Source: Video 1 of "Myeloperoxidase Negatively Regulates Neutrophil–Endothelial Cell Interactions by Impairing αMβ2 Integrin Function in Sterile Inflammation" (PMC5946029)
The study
The authors compare wild-type mice with mice lacking MPO, an enzyme of neutrophil granules that uses hydrogen peroxide to make oxidants, and test what it does in the interactions of neutrophils with the vessel wall and with platelets.

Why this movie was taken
It is the wild-type (C57BL/6) example; Video 2 is the MPO knockout. Identification rests on the file name and caption; no genotype label is visible in the frames. Intravital microscopy of a cremaster muscle venule (venules chosen were 25-40 µm in diameter) in a live, anaesthetised male mouse after intrascrotal TNF-α. Neutrophils carry Alexa Fluor 647 anti-Ly-6G and platelets DyLight 488 anti-CD42c; the colours are not stated, but red is presumably neutrophils and green platelets, with yellow where they overlap, on a grey transmitted-light image. Single panel, 60x water objective. The printed clock runs from 0 to about 60.7 s over 151 frames (about 0.4 s apart on average). No scale bar; flow direction is not marked.

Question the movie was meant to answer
How do neutrophils and platelets behave, relative to each other and to the vessel wall, in an inflamed venule of a wild-type mouse?

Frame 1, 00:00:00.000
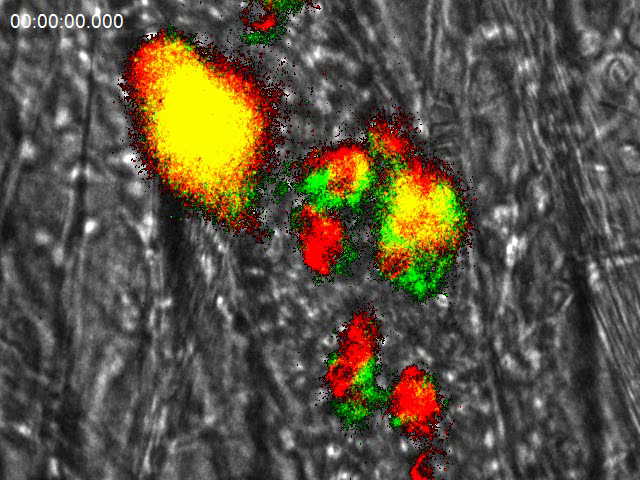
This cremaster venule carries blood out of muscle that TNF-α has inflamed, and its endothelium is the surface on which circulating neutrophils are recruited. In other work, TNF-α makes the endothelium display selectins and ICAM-1, so neutrophils roll, arrest through β2 integrins, crawl and may leave the vessel. Platelets can then bind the arrested neutrophils, through P-selectin to PSGL-1 and GPIb to Mac-1. MPO is present in this wild-type animal, and the comparison with the knockout asks whether its oxidants alter these contacts.

Recruitment is already well under way: at least half a dozen Ly-6G-positive neutrophils lie in the venule, which runs lengthwise between the striated muscle fibres. Most carry CD42c-positive platelets, some as a patch on one side or end of the cell, which suggests platelets bound to part of the neutrophil surface; one neutrophil is nearly bare. Two larger bodies are strongly positive for both markers. The smaller is probably a neutrophil–platelet cluster. The largest, beside the venule's edge, is so saturated that its overlap cannot prove platelet binding; it could be several cells or one that took up both antibodies.

A single frame cannot separate firm arrest from slow rolling or crawling, nor reveal flow direction.

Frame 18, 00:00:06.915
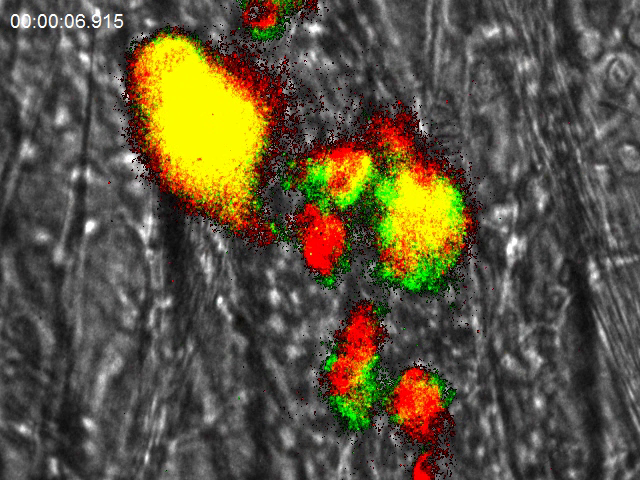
The neutrophils are held firmly while a platelet travels slowly along the vessel and reaches one of them. Each Ly-6G-positive cell keeps its place relative to the muscle over seven seconds, although the unlabelled blood beside it is completely replaced between frames, so they resist flow. Rolling neutrophils would usually travel several micrometres or more in this time, which favours arrest, known to depend mainly on the β2 integrin LFA-1, with Mac-1 serving the later crawling step (PMC3603207).

A compact CD42c-positive body, about the size of one platelet, appears at about 1.6 s in the lumen above the mixed cluster. It moves steadily toward the tip of the cluster's Ly-6G-rich upper end, and from 4.4 s it lengthens along that surface and merges with CD42c there. It covers about three-quarters of a neutrophil diameter in 3.6 s, roughly 2 µm per second if the neutrophil is about 10 µm wide. Free flow would carry it off within a frame, so it was probably translocating on short-lived bonds, and its path suggests that flow runs from the upper end of the field toward the lower.

The other CD42c patches stay on the same sides of their neutrophils, which supports stable adhesion over chance overlap.

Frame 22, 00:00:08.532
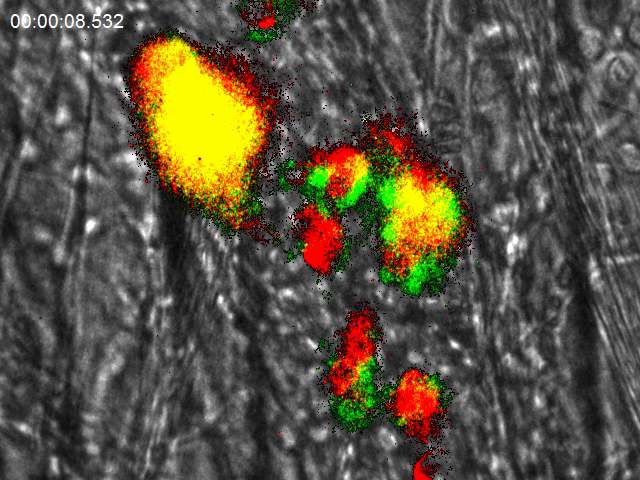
The neutrophils remain arrested over another 1.6 s, while a small platelet-sized body settles briefly beside the nearly bare one. From 7.3 s a compact CD42c-positive body lies against that neutrophil's flank facing the saturated body, and it stays close there, fading, through 8.5 s. Blood in the lumen is replaced between frames, so a body that lingers for over a second is probably a platelet held by a few bonds, to this neutrophil or to endothelium beside it.

A second contact on the same cell looks weaker. A small CD42c-positive tag below it stretches slightly away at 7.3 s, then is essentially gone within half a second. A loosely tethered platelet or fragment may have been pulled off by flow, but a tag this faint could also have left focus or dropped below the display threshold.

Most other platelets are held firmly, as the CD42c patches keep their places on the small neutrophils and the mixed cluster. The cluster's platelet-rich lower end persists, so its changes of outline are probably flicker. With less saturation, platelet signal stands out along its flanks and lower end and Ly-6G at its top, which fits platelets attached around one or more neutrophils better than a single double-stained cell.

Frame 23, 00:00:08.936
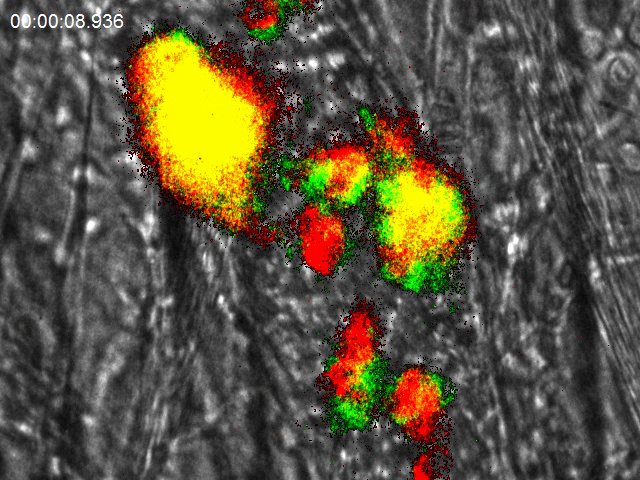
CD42c-positive material again reaches the tip of the mixed cluster's Ly-6G-rich upper end, where a platelet arrived at about 4.4 s. A compact, elongated body, small enough to be a single platelet, now lies there, where 0.4 s earlier there were only a few faint specks. A platelet in free flow would probably smear out or cross the field in this time, so a compact spot suggests one that is slowed or tethered, perhaps through GPIb to Mac-1 or P-selectin to PSGL-1. Its return to the same edge could mean that this surface catches passing platelets repeatedly, or that one attached platelet swings into view. One frame cannot distinguish these; whether it stays will decide.

The neutrophils remain arrested, and the platelets on the smaller ones keep their places. The zone positive for both markers broadens in the cluster, but both signals rise by about a fifth across the whole field in this same frame, so this is brighter signal and not platelets spreading over the neutrophils.

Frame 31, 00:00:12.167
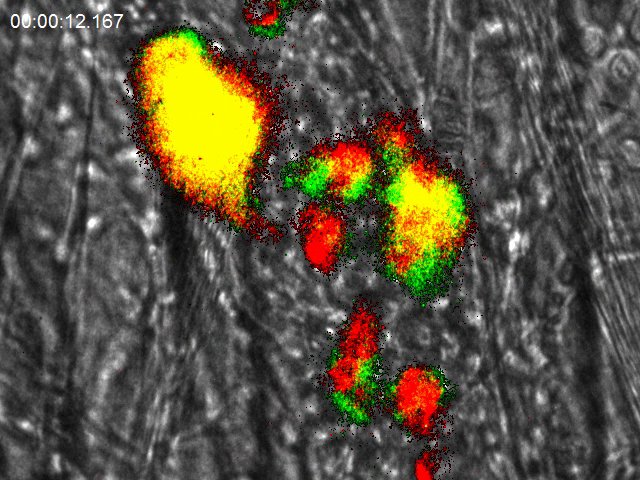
Platelet material keeps returning to the edge of the mixed cluster's upper end but does not settle as one fixed body. The CD42c-positive body from the tip lies nearer the neck 0.4 s later, the same direction as the platelet that arrived at about 4.4 s, and by about 10 s it cannot be separated from the signal there. At 11.3 s CD42c outlines the same tip and edge again, then clears by 12.2 s. Platelets sliding one after another along this neutrophil, or one held at the neck and swinging, would both do this. Firm capture at the tip is not supported.

Established contacts look sturdier. The neutrophils remain arrested, and the upper small neutrophil keeps its CD42c patches, including a short trail of platelet signal on one side, probably because several bonds share the load.

Faint CD42c specks briefly reappear beside the lower end of the nearly bare neutrophil, which weakens the suggestion that a tag there was pulled off for good. Both markers are brighter in every cell from 8.9 to 11.3 s and fall back together by 12.2 s, so the late shrinking of labelled areas is not platelet loss.

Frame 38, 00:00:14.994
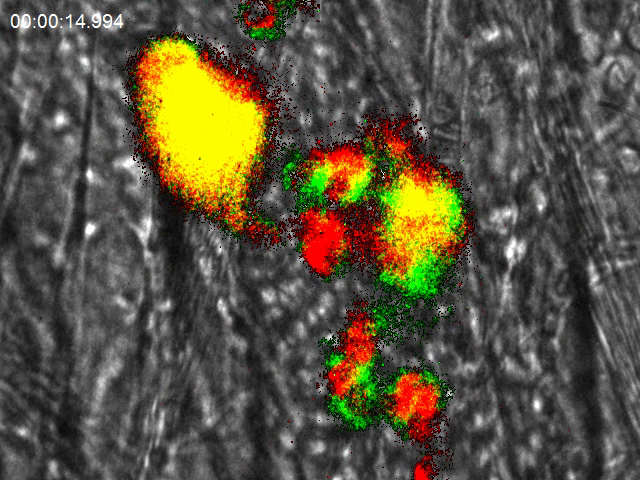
The arrested neutrophils and their platelet cargo hold, while less firmly held or moving cells probably pass around them. In the latest frame, faint Ly-6G signal fills the gap between the nearly bare neutrophil and the mixed cluster, and a diffuse CD42c haze lies just below the cluster. Both appear within 0.4 s, too fast for crawling or new arrest. They could be a neutrophil and platelets carried past in the flow, even one platelet-bearing neutrophil displaced between channels if these were exposed in turn; brief defocus remains possible.

Platelet signal also appears beside the cluster's upper end, then along its neck, and about a second later its shoulder bulges with CD42c before shrinking back. This could be a platelet sliding along the neutrophil surface on short-lived bonds, but its identity cannot be followed with certainty.

CD42c beside the nearly bare neutrophil's lower end keeps returning, so the tag I thought was lost is probably still attached and hovering near detection.

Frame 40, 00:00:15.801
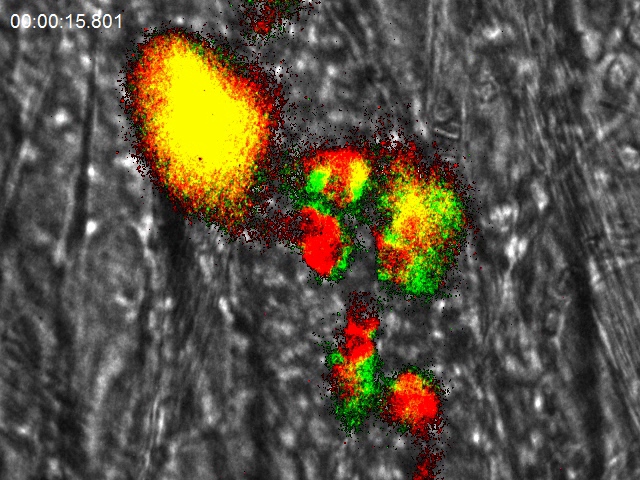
The arrested neutrophils hold their positions, while the signals that appeared around them at 14.994 vanish. The faint Ly-6G between the nearly bare neutrophil and the mixed cluster, and the CD42c haze below the cluster, are both gone 0.4 s later and do not return. That fits cells or platelets swept past in the blood, not new adhesion, although a one-frame focus change could look the same.

The nearly bare neutrophil does carry platelet material: a CD42c crescent lies along its flank facing the cluster in both later frames, strengthening the case for a small attached platelet or fragment. CD42c also briefly fills the space between the upper small neutrophil and the cluster, then mostly fades. This could be a loosely held platelet touching both, but no lasting bridge forms.

In the last frame the cluster's double-positive zone becomes patchier, with CD42c still along its flank and lower end. The saturated body's double-positive core shrinks at the same time, so dimming or defocus is likelier than platelet detachment.

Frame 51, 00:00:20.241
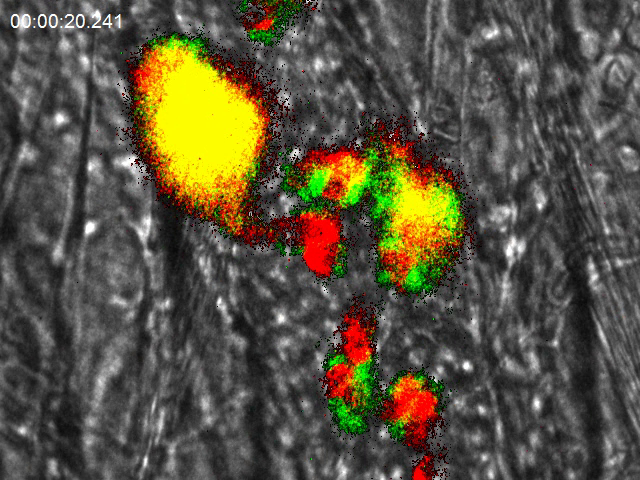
The neutrophils stay arrested for another 4.4 s, and platelet contact between two of them now looks more durable. CD42c signal returns to the gap between the upper small neutrophil and the mixed cluster, builds over about three seconds, and ends as a nearly continuous link along the cluster's flank. My remark that no lasting bridge forms was therefore premature: one or more platelets may be touching both neutrophils. However, CD42c also strengthens on the cluster's shoulder, the saturated body's upper edge and the lowest round neutrophil's rim while outlines sharpen, so a focus shift may be revealing platelets already attached.

Below the cluster, a faint CD42c streak reaches toward the elongated neutrophil for about a second, then disappears, as a weakly tethered platelet might.

Ly-6G signal between the saturated body and the nearly bare neutrophil narrows into a strand. It could be a thin neutrophil process, but the haze was already there and clearer focus could explain the change.

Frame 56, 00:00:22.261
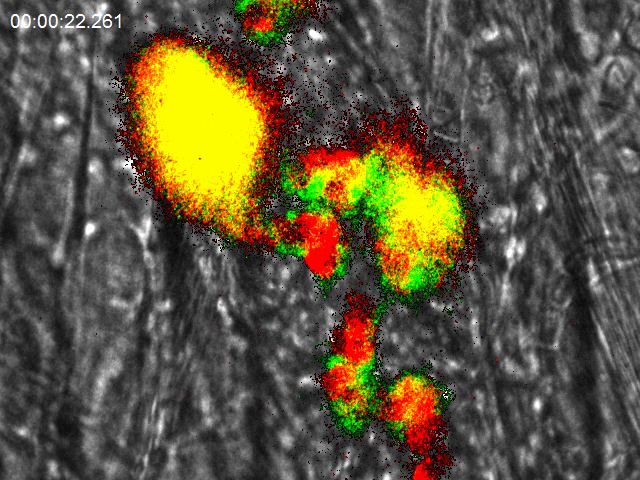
The neutrophils stay arrested, and the platelet link between the upper small neutrophil and the mixed cluster persists for another two seconds. CD42c fills that junction in every frame and broadens late on, which supports platelets held against both cells rather than passing by. The final broadening itself is less certain, because Ly-6G halos and double-positive zones expand on many cells at once, as brighter signal or a focus shift would produce.

A weaker platelet contact may be re-forming below the cluster. Faint CD42c reappears there and, in the last two frames, lies along the elongated neutrophil's upper flank, almost reaching the cluster. Its return near the earlier streak fits a tethered platelet or fragment swinging in the flow, or repeated brief captures.

The nearly bare neutrophil shows more CD42c around its edges, probably attached platelet material becoming more visible. The strand beside it breaks up, gains CD42c specks, then refills with Ly-6G, which weakens my suggestion of a thin neutrophil process.

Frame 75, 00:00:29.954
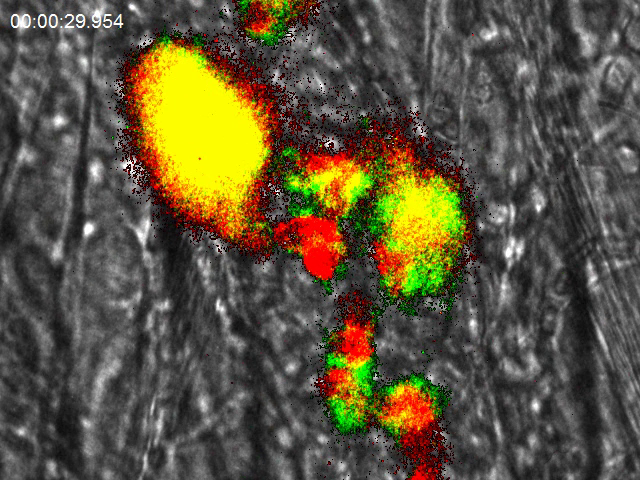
The platelet link between the upper small neutrophil and the mixed cluster gives way, while both neutrophil bodies stay attached. CD42c still spans their junction at about 25.9 s, but by 27.5 s a gap has opened, and only patchy signal crosses it through 29.95 s. Overall brightness is steady over this period, so the opening is probably real, although a focus change might hide a thin connection. I called this contact durable too soon. Platelets probably stayed on each neutrophil as the weaker contact between them failed, since strong CD42c remains on both sides.

Below the cluster another contact comes and goes. CD42c reaches along the elongated neutrophil's flank near 24.7 s, fades, returns at least as strongly at 28-29 s as a link toward the cluster's lower end, then weakens again by 29.95 s. A loosely tethered platelet swinging between the two cells would do this.

After 30 s, crawling at around 10 µm per minute should have moved a neutrophil by roughly half its diameter. None has gone nearly so far: the lowest round neutrophil has shifted by about a tenth of its diameter at most. Firm arrest is better supported, with slow creeping still possible.

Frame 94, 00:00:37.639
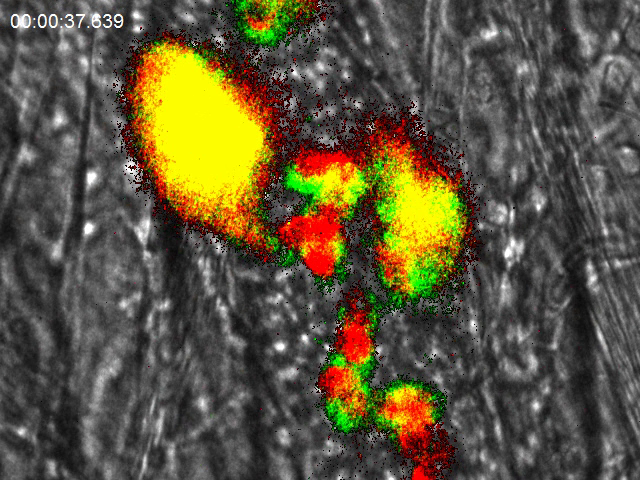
The lowest round neutrophil has begun to creep along the wall, while the others remain arrested. It hardly moved until about 30 s, but by 37.6 s it lies almost a fifth of its diameter farther down the venule and toward the elongated neutrophil. This is slower than the crawling usually reported and probably marks early Mac-1-dependent movement. CD42c now caps its upper edge, more than at similar overall brightness near 10 s, so it has probably gained platelets or turned platelet-bearing surface into focus.

A platelet-sized CD42c body slides past the nearly bare neutrophil. It is visible from 36.0 s between that cell and the saturated body, spans the gap as an elongated streak at 36.4 s, then lies against the neutrophil's lower flank before fading by about 37.6 s. Holding one place for over a second in replaced blood fits a short-lived tether better than free passage.

The link between the upper small neutrophil and the mixed cluster reappears near 32.4 s, remains patchy, and is mostly open again at the end, so an intermittent contact now fits better. On the upper small neutrophil, scattered CD42c patches become one compact side lobe by 32.4 s. The elongated neutrophil's two Ly-6G regions, separated by a CD42c band, could be two cells with platelets between them.

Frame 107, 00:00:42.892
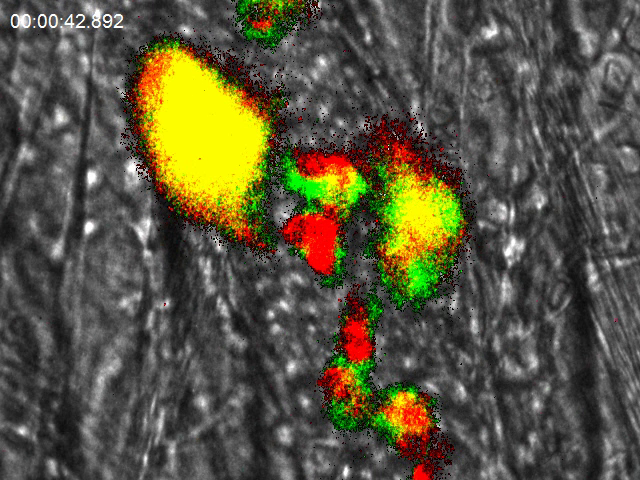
The lowest round neutrophil keeps creeping and is now about a quarter of its diameter from where it began, closer to the elongated neutrophil, while the other neutrophils hold their arrest. CD42c lies along its rim, so its platelets are carried with it.

The platelet contact between the upper small neutrophil and the mixed cluster keeps flickering. CD42c extends from the cluster's shoulder to that neutrophil at about 38.4-39.3 s, thins, fills the junction again at 42.1 s and is largely open 0.8 s later. Repeated closure at one place fits platelets fixed to each cell and touching intermittently, but the final opening coincides with a drop in signal from every cell.

A separate faint CD42c patch appears beside the elongated neutrophil at 38.4 s, lies lower, against the junction of its two Ly-6G regions, at 39.3 s, and is gone by 40.5 s. It could be one platelet slowed by weak bonds, then released, but two passing platelets would look similar.

CD42c persists at the cluster's lower end and on the upper small neutrophil's side lobe. Double-positive areas shrink everywhere at the end, so dimming is likelier than platelet loss.

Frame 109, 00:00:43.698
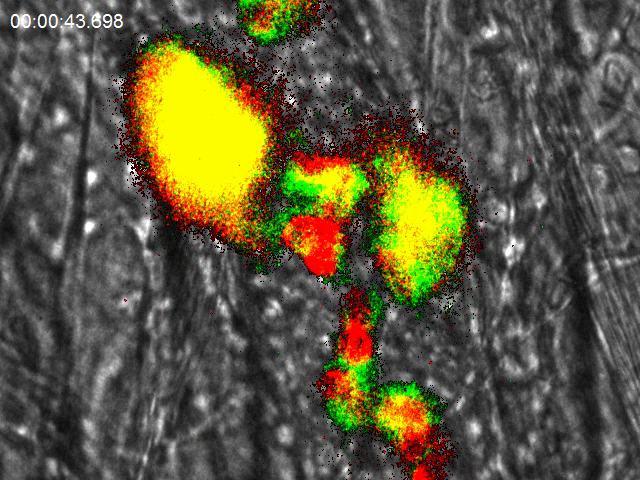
The neutrophils stay arrested, and platelet material returns to the gap between the saturated body and the nearly bare neutrophil. This gap is almost free of CD42c at 42.9 and 43.3 s. By 43.7 s, diffuse CD42c fills much of it, reaching from the upper small neutrophil's side lobe down to the nearly bare cell, whose facing flank gains double-positive specks. A compact body lay in about the same place at 36.4 s, so a loosely tethered platelet may be swinging back into view there, or the narrow space may briefly slow passing platelets.

One frame cannot show capture, and the halos of the saturated body and several other cells widen at the same moment, so brighter signal or a focus shift may contribute. The same caution applies to the mixed cluster, where double-positive signal spreads toward the lower end without the cluster moving. Its junction with the upper small neutrophil remains mostly free of CD42c.

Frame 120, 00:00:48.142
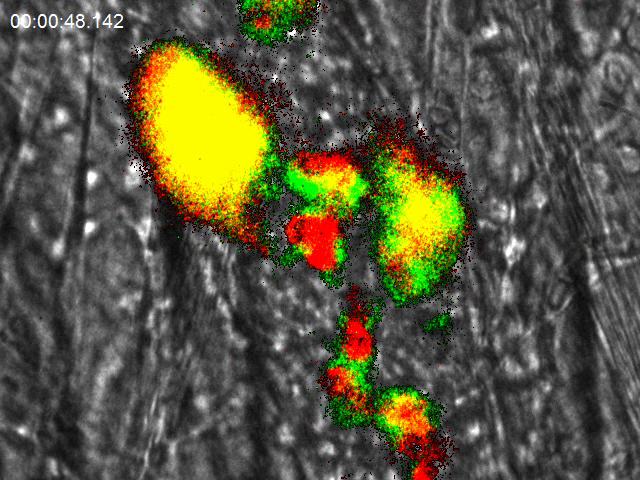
Platelet material gathers below the mixed cluster, perhaps drawn off it or caught on the endothelium beside it, while the neutrophils above stay attached. From about 44.5 s, CD42c at the cluster's platelet-rich lower end grows a faint tail, most extensive at 46.5-46.9 s. At 47.3 s little of it is left, and at 48.1 s a small separate CD42c patch lies near its far end. Free flow would carry a platelet away within a frame, so this may be one held by a thin membrane tether or briefly caught on the wall; different platelets slowing there could look the same. The tail points away from the side on which an earlier platelet approached, so it may point downstream.

The nearly bare neutrophil is also collecting platelet material. Diffuse CD42c condenses against its lower flank by 45.3 s, thins at about 46.1-46.5 s and is back at 46.9 s, then weakens again as all the labelled cells dim. A loosely bound platelet that lets go and catches again would do this. The upper small neutrophil's side lobe holds throughout, so firm and weak platelet contacts coexist on neighbouring cells.

The lowest round neutrophil has crept about a third of its diameter by now.

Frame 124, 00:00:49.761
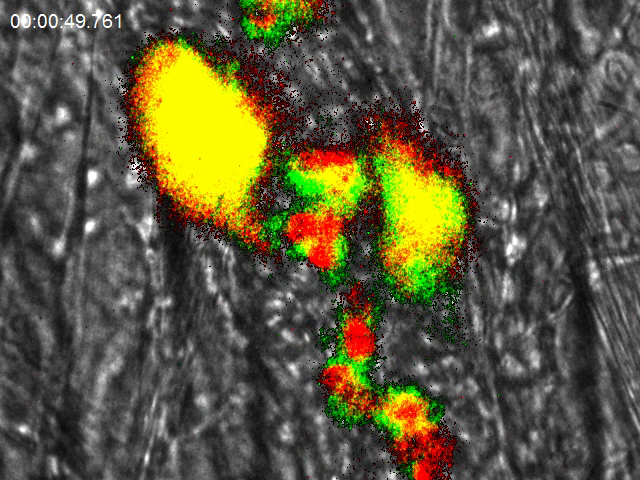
The neutrophils stay attached while loosely held platelet material continues to move around them. Below the mixed cluster, the separate CD42c patch shrinks to faint specks by 48.95 s and partly returns at 49.36 s. By 49.76 s it is a diffuse trail running from the cluster's lower end to about the same place. Material that lingers near one spot for 1.6 s and then appears linked again fits a platelet or fragment on a flexible tether better than one shed into the blood, so my suggestion that platelet material was being drawn off now looks less likely. A series of platelets slowing there could look similar.

The nearly bare neutrophil shows CD42c again on its lower flank facing the saturated body. It is distinct by 48.95 s, while all cells are still dim, and stays in the next two frames, while a faint link extends across the gap. Contact at this surface has come and gone since about 45 s and now looks firmer, so a platelet is probably re-engaging there. Double-positive zones also widen on many cells from 49.36 s, so rising brightness may exaggerate the gain.

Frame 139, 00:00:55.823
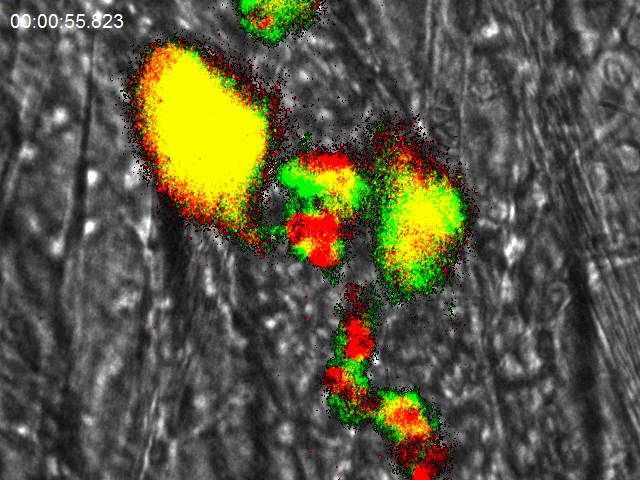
The platelets stay mobile within limited areas while their neutrophils remain attached through nearly 56 s. On the upper small neutrophil, the CD42c side lobe stretches into a point toward the saturated body at 51.0-51.8 s, then becomes blunter but stays attached. A platelet anchored at one end and swinging in the flow would do this, as would a brief touch on the neighbouring cell.

Below the mixed cluster, the diffuse trail repeatedly condenses into a compact CD42c patch about the size of a platelet, at 50.6, 52.2, 52.9 and 54.2 s, each time in a slightly different place within the same small area. It thins to specks by 55.0 s and is almost gone at 55.8 s. One platelet swinging on a tether, in and out of focus, would look like this, although successive platelets slowing at one spot remain possible.

The nearly bare neutrophil now carries CD42c on both lower flanks. These patches outlast the diffuse signal in the gap and remain at 55.8 s, so its platelet cargo is probably firmer than before. Double-positive cores shrink on all cells in the last frame as the whole field dims, so that fading is not evidence of detachment. The lowest round neutrophil has crept slightly farther.

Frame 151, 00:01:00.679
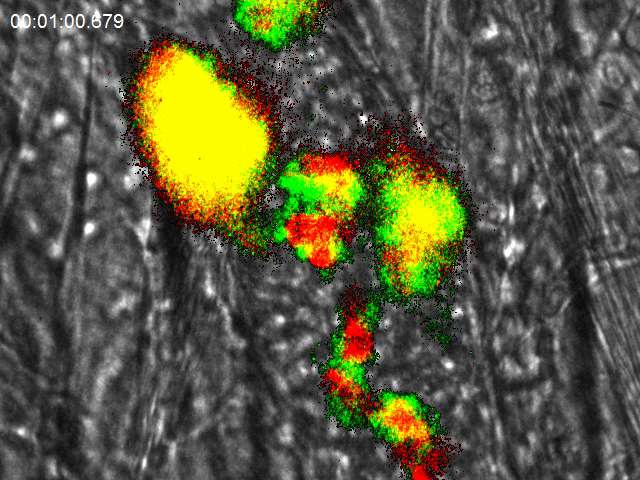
The neutrophils are still on the wall after a full minute, but one of them has crept. The lowest round neutrophil lies about two-fifths of its diameter from its starting place, nearly all of it travelled after 30 s, and now meets the lower end of the elongated neutrophil. That is roughly 4 µm in half a minute if the cell is 10 µm wide, much slower than rolling. The nearly bare neutrophil has changed shape in place, with a broad Ly-6G lobe toward the saturated body where a faint strand lay earlier, perhaps as it spreads on the endothelium.

Platelet contacts are more dynamic. Below the mixed cluster, faint CD42c specks reappear at about 58.3 s, largely fade, then form a diffuse trail again at 60.7 s, as tethered material swinging in flow might. The nearly bare neutrophil keeps CD42c on both lower flanks, and at 60.7 s signal on its side facing the saturated body extends up toward the upper small neutrophil's side lobe, perhaps a platelet touching both. CD42c along the elongated neutrophil's upper flank strengthens by 58.3 s and fluctuates afterwards.

This wild-type venule thus shows arrest with slow creeping, and both stable and intermittent platelet contacts; MPO's role needs the knockout comparison.

